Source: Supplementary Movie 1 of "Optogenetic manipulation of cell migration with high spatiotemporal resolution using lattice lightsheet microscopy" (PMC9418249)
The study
The authors adapt a lattice lightsheet microscope so that a thin, positionable Bessel beam can stimulate light-sensitive proteins in chosen parts of living cells while the same microscope records the cells in 3D.

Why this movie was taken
It tests different stimulation powers. Human U2OS osteosarcoma cells express CRY2olig, a blue-light-sensitive plant protein, fused to the red fluorescent protein mRuby3. Grey brightness shows the mRuby3 signal, imaged with a 561 nm lattice lightsheet. Four panels show separate fields, labelled with the stimulating power at the back aperture: 0.5 nW (top left), 1.0 nW (top right), 2.0 nW (bottom left), 4.0 nW (bottom right). Each frame is a maximum projection of a 131-plane volume, 3 s apart; the printed clock runs from 0 to 180 s. Stacks before stack 20 (60 s) are unstimulated controls; from then on the beam (488 nm in the paper's scheme), aimed at the middle of the cell, is switched on at every plane of each volume. No scale bar is visible in the frames seen.

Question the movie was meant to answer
Does the distribution of the CRY2olig-mRuby3 signal change over time, where in the cell, and does this depend on stimulation power?

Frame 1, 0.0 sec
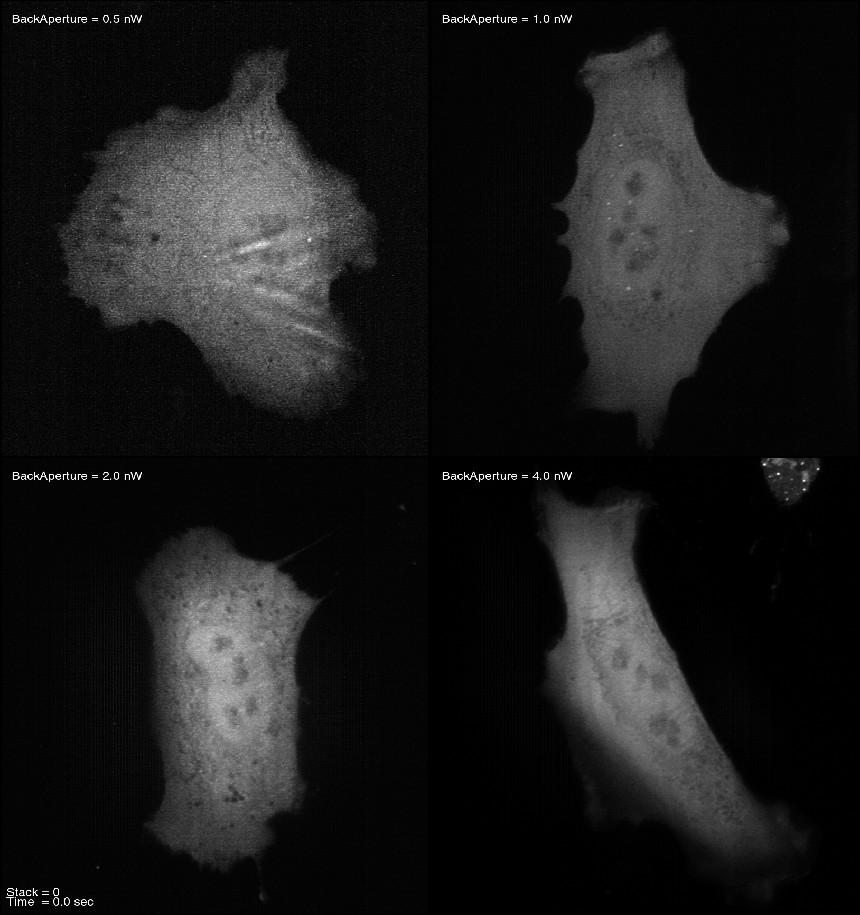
CRY2olig is a variant of the plant photoreceptor cryptochrome 2 that carries a flavin chromophore. In other work, blue light excites the flavin and exposes surfaces through which the proteins bind one another, so dispersed molecules gather into clusters within seconds to minutes, then come apart over many minutes in the dark. The 561 nm light that images mRuby3 is poorly absorbed by the flavin, so it should report the protein without much activating it. The experiment asks whether a beam through mid-cell can trigger clustering there, and how much light that takes.

At time zero, 60 s before stimulation, the four main cells hold the protein largely in its dispersed state. It fills cytoplasm and nucleus smoothly, leaving dark patches in the nuclei that are probably nucleoli, and small dark spots in the cytoplasm that are probably vesicles or other organelles excluding it. The 1.0 nW cell already has a few puncta, and the 0.5 nW cell has bright streaks, perhaps stress fibres or membrane folds. The neighbour at the edge of the 4.0 nW field is full of bright puncta, perhaps from earlier light exposure or spontaneous aggregation, so puncta alone do not prove a response to the beam. Expression may also differ between cells, which matters because clustering depends on concentration as well as light.

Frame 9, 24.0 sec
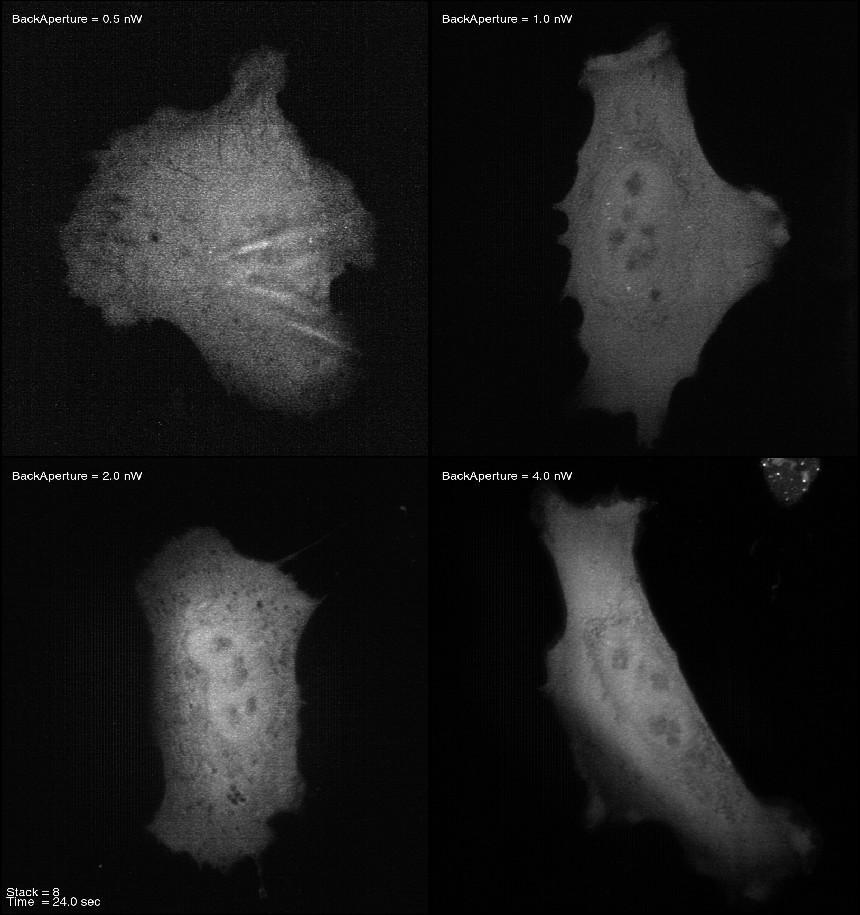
The CRY2olig in all four main cells stays dispersed over these 24 s, with no new crop of puncta in the cytoplasm or nucleus after eight more volumes under 561 nm light. That supports the idea that imaging alone hardly excites the flavin, at least over this short time, so these cells are a usable baseline for the blue beam.

The cells are still alive and busy inside: the small dark spots that exclude the protein shift slightly in the cytoplasm, as vesicles or other organelles would, while the nucleolus-like patches and cell outlines hold nearly still. The streaks in the 0.5 nW cell also persist in place, which fits stable structures such as stress fibres or fixed folds better than fast membrane ruffles. The few puncta in the 1.0 nW cell do not multiply. The neighbour beside the 4.0 nW cell keeps its puncta, but 24 s is too short to tell slowly dissolving light-induced clusters from permanent aggregates.

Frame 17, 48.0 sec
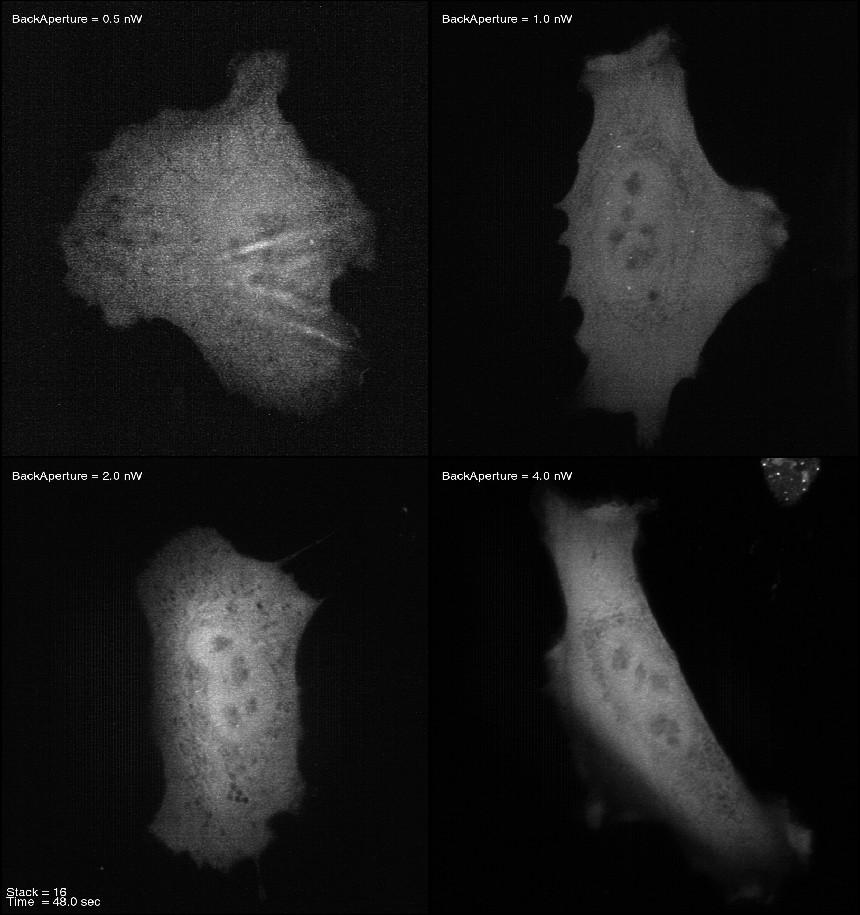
CRY2olig is still dispersed in all four main cells after 48 s of 561 nm imaging: no new wave of clusters has formed in the nucleus or cytoplasm, and the few puncta in the 1.0 nW cell have not multiplied. With the blue beam still off, this extends the dark-state baseline almost to its end, so abrupt clustering after 60 s would be hard to blame on imaging light.

The cells themselves keep remodelling. The group of protein-excluding spots near one end of the 2.0 nW cell rearranges, as moving vesicles would, and a similar dark spot in the 0.5 nW cell fades from view. The 4.0 nW cell changes most: its end margins shift, probably by ruffling, and a small nucleolus-like patch that was clear at the start but faint at 24 s becomes distinct again in its nucleus, perhaps because the cell or imaged volume shifted slightly in depth. These changes alter where the protein is excluded or how thick the cell is; they are not oligomerization.

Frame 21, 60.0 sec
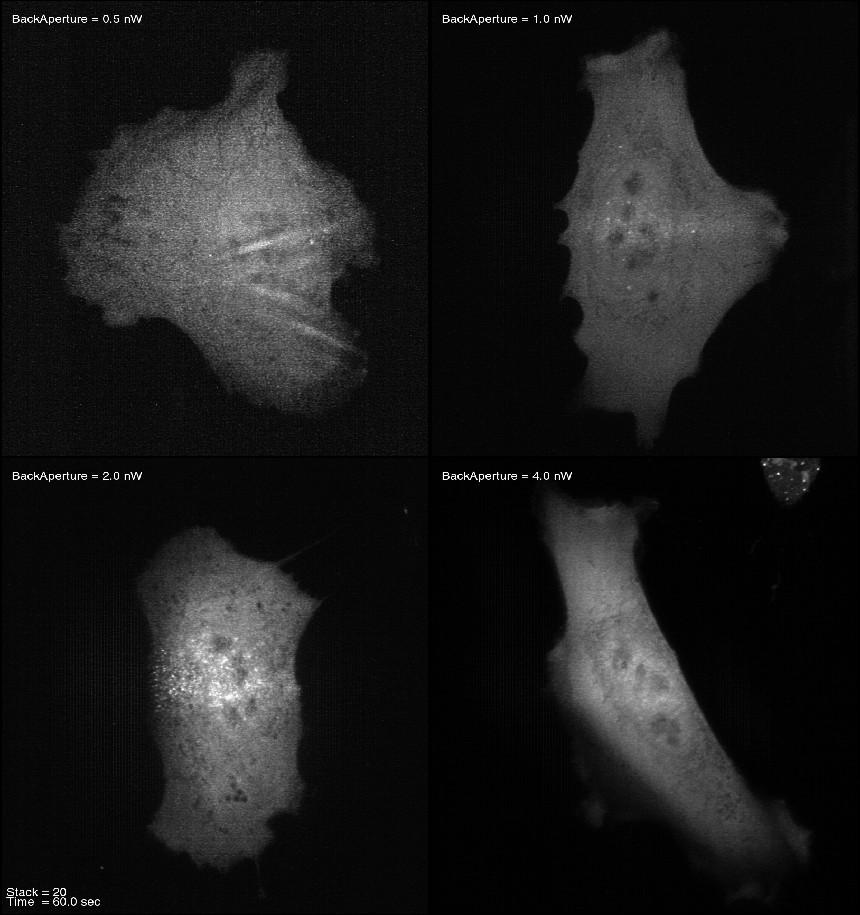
CRY2olig begins to cluster in the first volume that includes the blue beam. In the 2.0 nW cell, still smooth 3 s earlier, dense puncta appear in a band across mid-cell, overlying the nucleus and reaching the cytoplasm at one margin, while both ends stay dispersed. Presumably, excited molecules bind neighbours and grow into multimers before they can diffuse far, which would keep the response local. The onset within one volume, after a quiet baseline, points to blue light rather than 561 nm imaging as the trigger.

The 1.0 nW cell forms a few new puncta around its nucleolus-like patches, and the 0.5 nW cell shows no clear response. The 4.0 nW cell brightens across mid-nucleus but lacks distinct puncta, so the early response does not simply follow power; expression, cell thickness or beam alignment may matter. Its smooth glow, like the faint band in the 1.0 nW cell, could be unresolved oligomers or mRuby3 weakly excited by the beam itself.

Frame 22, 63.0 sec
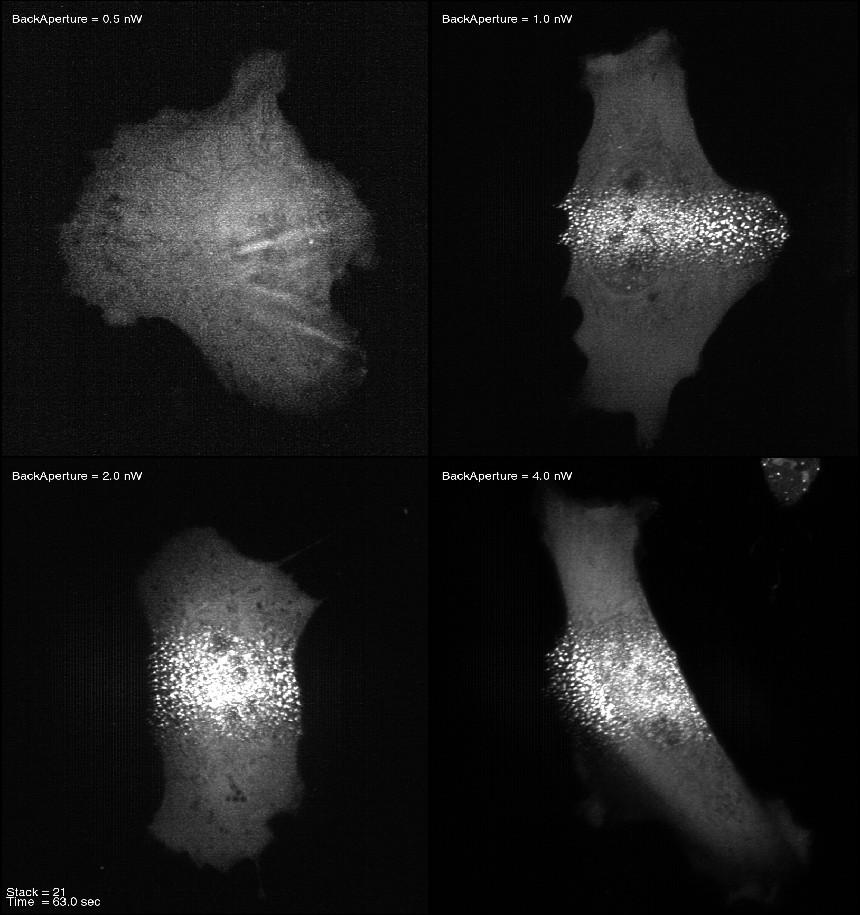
CRY2olig now clusters across the full width of the 1.0, 2.0 and 4.0 nW cells, within about one volume of the first response. Puncta pack both cytoplasm and nucleus in a band through mid-cell, while the ends stay smooth. They look coarser in the cytoplasm of the 4.0 nW cell and finer over its nucleus, perhaps because concentration or crowding differs between compartments. Nucleolus-like patches still exclude much of the protein.

The band is narrowest at 1.0 nW and wider at the two higher powers, as expected if more power carries the beam's weaker flanks over a clustering threshold. The 0.5 nW cell stays dispersed, but its grainy signal may mean lower expression, so power alone is not proven limiting.

The ends of the responding cells look dimmer; diffusion into the clusters could drain them, but display rescaling is also possible. The 4.0 nW cell's earlier glow was probably early, unresolved oligomers, so its lag was brief.

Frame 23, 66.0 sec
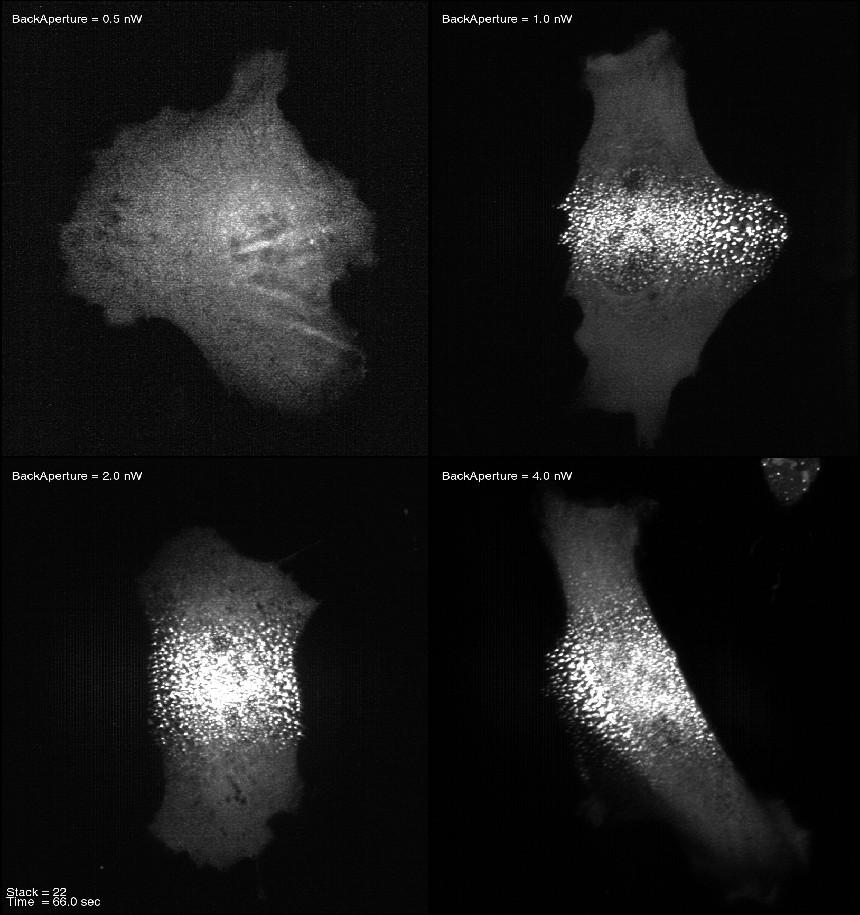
CRY2olig clustering spreads outward and the first clusters mature. In the 1.0, 2.0 and 4.0 nW cells the band widens toward both ends within 3 s, with smaller, dimmer puncta along its new margins. Probably the beam's weak flanks excite enough flavin only as dose accumulates, though activated molecules diffusing outward could contribute.

In the protruding cytoplasm of the 1.0 nW cell, puncta grow larger and stand farther apart on a darker background, so clusters are probably capturing dispersed protein and perhaps merging. Nuclear puncta remain finer, and new ones now reach the nuclear edge while the cytoplasm just beyond stays smooth.

The unlit end of the 4.0 nW cell dims further, while its punctate neighbour appears to change less. This favours diffusion into the clusters over display rescaling, without excluding it. The 0.5 nW cell shows a slightly brighter nuclear region and perhaps a few faint specks, possibly a slow response beginning.

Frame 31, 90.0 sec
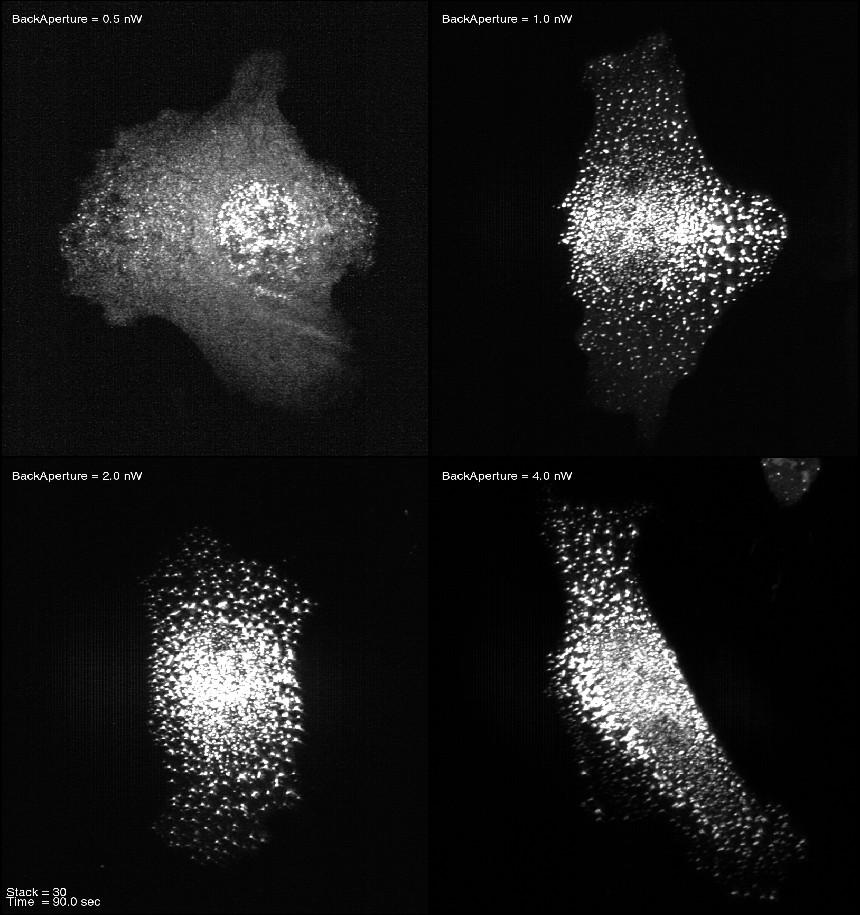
CRY2olig clustering is no longer confined to mid-cell, and it spreads faster at higher power. Small puncta reach both ends of the 4.0 nW cell by about 75 s; in the 2.0 nW cell one end fills by about 75 s and the other by 81–84 s. The puncta then brighten as the smooth signal between them falls. The 1.0 nW cell takes until nearly 90 s, and its farthest tip keeps a faint dispersed pool. Clusters thus seem to grow by consuming free protein. Photoactivated molecules, long-lived in other work, could diffuse to the ends and nucleate clusters there, but accumulating stray blue light would also spread farther and faster at higher power.

The 0.5 nW cell does respond, only later: puncta emerge in its nucleus from about 69–75 s, then in cytoplasm on both sides at the same level by 81–90 s, while its ends stay smooth. Low power therefore delays and confines clustering rather than abolishing it, though low expression may contribute. The nuclear lead could reflect a richer local pool or easier nucleation: in HeLa cells CRY2olig gathers first at sites resembling nuclear speckles, bodies rich in splicing factors (PMC5482817). Part of a streak beside the nucleus becomes beaded, suggesting that protein there clusters too.

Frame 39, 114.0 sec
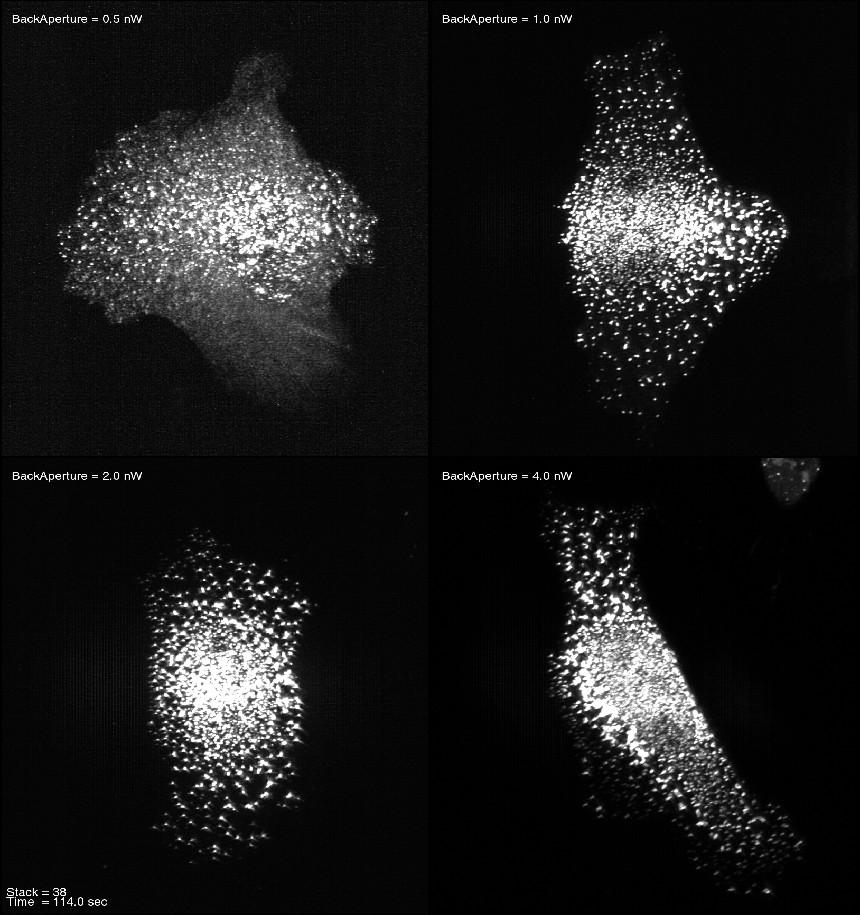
CRY2olig in the 0.5 nW cell now goes through the growth phase the other cells completed earlier. Its cytoplasmic puncta brighten steadily. They already stand out about as strongly as the nuclear ones at around 90 s and more strongly by 96–105 s, so the nucleus loses its early lead. Clusters also spread toward one end, but the opposite lobe stays smooth while dimming. That suggests free protein diffuses out of the lobe and is captured by mid-cell clusters, though bleaching may contribute.

The 1.0 nW cell uses up its last visible dispersed pool: the far tip's haze fades by about 102 s, leaving scattered puncta. The 2.0 and 4.0 nW cells change little in extent, presumably because little free protein remains, but their clusters begin to coarsen. Toward the ends the puncta become roughly 15–20% fewer and larger as small ones draw together, while those over the nucleus stay fine.

The 4.0 nW cell's neighbour keeps its smooth pool, although the nearby end of the stimulated cell is fully clustered. That would favour spread of activated protein within cells over stray light, but the neighbour's puncta do not move at all, so it may be dead or unresponsive. In another recording of the study, a neighbour outside a 445 nm beam did cluster, so stray light remains possible.

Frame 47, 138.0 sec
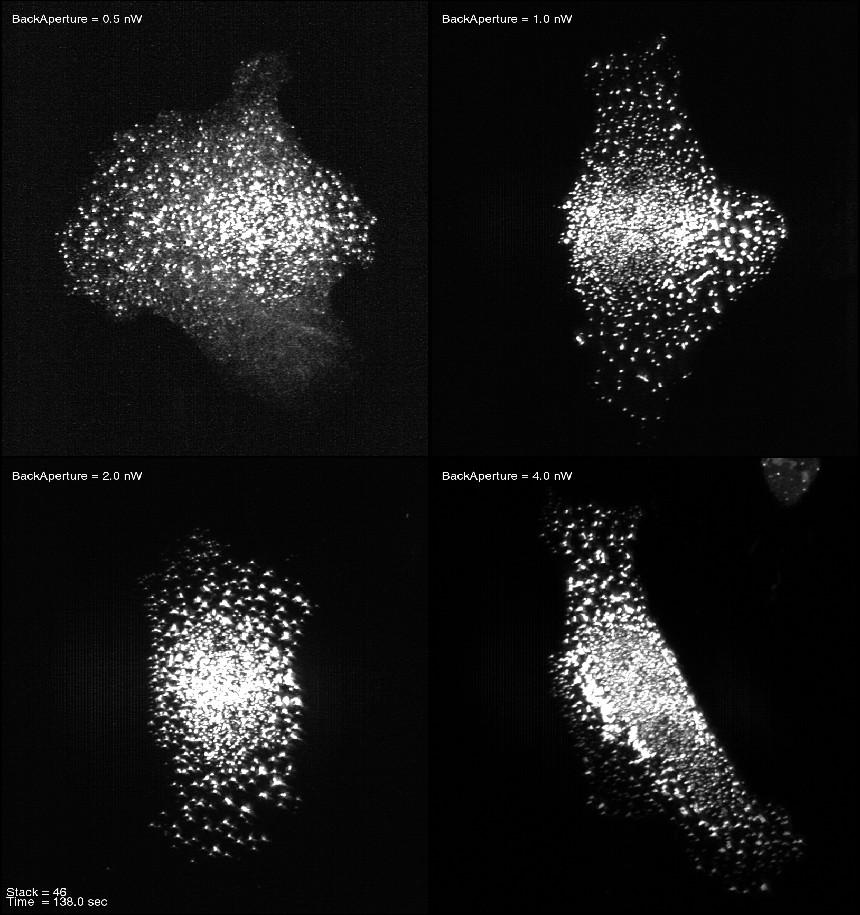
CRY2olig in the 0.5 nW cell keeps moving from its dispersed pool into clusters, with growth now most obvious in the cytoplasm. Puncta on both sides of the nucleus become brighter and stand out against a darker background, mostly by about 126–129 s, as expected if existing clusters capture free protein. New small puncta extend toward the narrow end, and some appear just beyond the nuclear edge at the base of the opposite lobe, blurring the once-sharp nuclear boundary. Most of that lobe stays smooth but dims further, so it probably still supplies free protein while too few activated molecules reach it to nucleate clusters; bleaching could add to the loss.

The 1.0, 2.0 and 4.0 nW cells gain no new clustered territory, suggesting that little free protein remains, but their cytoplasmic clusters keep coarsening. Puncta wander, meet and join, some into short rods, and they fall in number by about 30% at one end of the 1.0 nW cell and about 15% at ends of the other two. Clusters over the nucleus stay fine and hold their places better, as if chromatin hinders their meeting. The 4.0 nW cell's neighbour keeps both its smooth pool and the same motionless puncta.

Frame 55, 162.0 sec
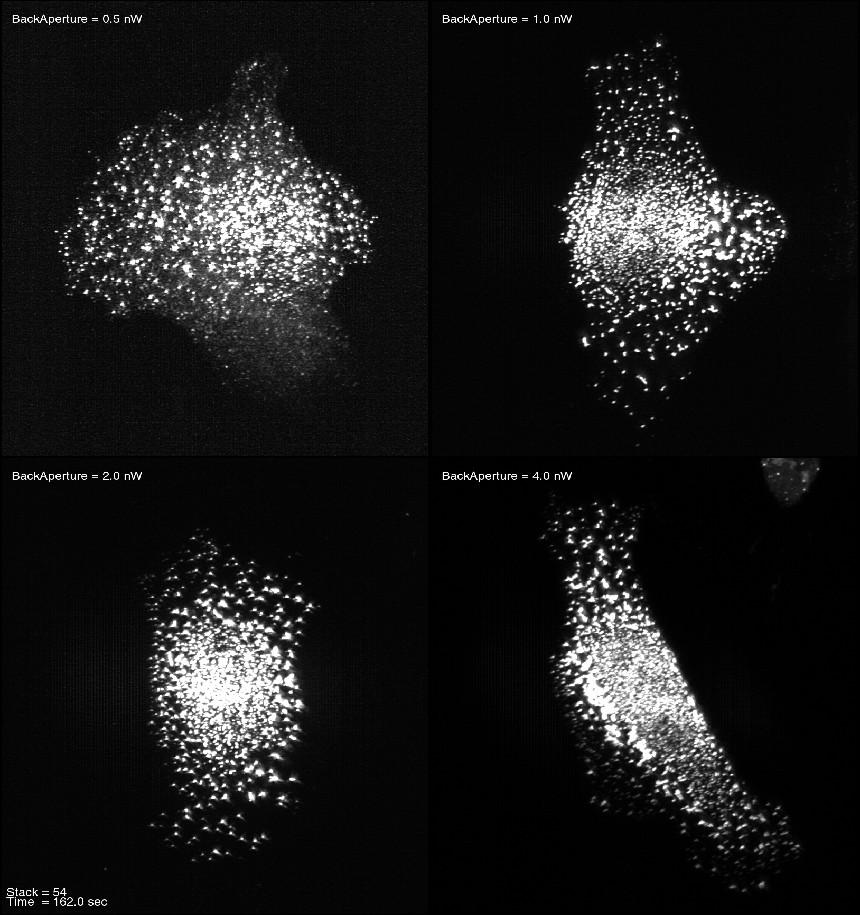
CRY2olig clustering in the 0.5 nW cell finally reaches the lobe that had stayed smooth. As the lobe's dispersed signal falls further, tiny dim puncta appear in it from about 150 s and are scattered toward its margin by 162 s, while small clusters also become clearer at the opposite narrow end. This cell therefore follows the same centre-to-ends sequence as the others, over more than 90 s, so low power delays the spread rather than setting a fixed boundary. Slow arrival of activated protein would explain this, but so would accumulating stray blue light. The lobe's puncta stay small, probably because mid-cell clusters, still brightening, have already captured much of its protein. Its streaks fade with the haze, suggesting that their protein was exchangeable or simply thick cytoplasm, though bleaching may contribute.

The 1.0, 2.0 and 4.0 nW cells keep the same overall layout, with coarse cytoplasmic clusters around fine nuclear ones. Their numbers now change little, although single cytoplasmic clusters still wander and occasionally join while nuclear ones mostly stay put. Slight dimming over the 2.0 nW nucleus could be bleaching; no dissolution is evident while stimulation continues. The 4.0 nW cell's neighbour still keeps its smooth pool.

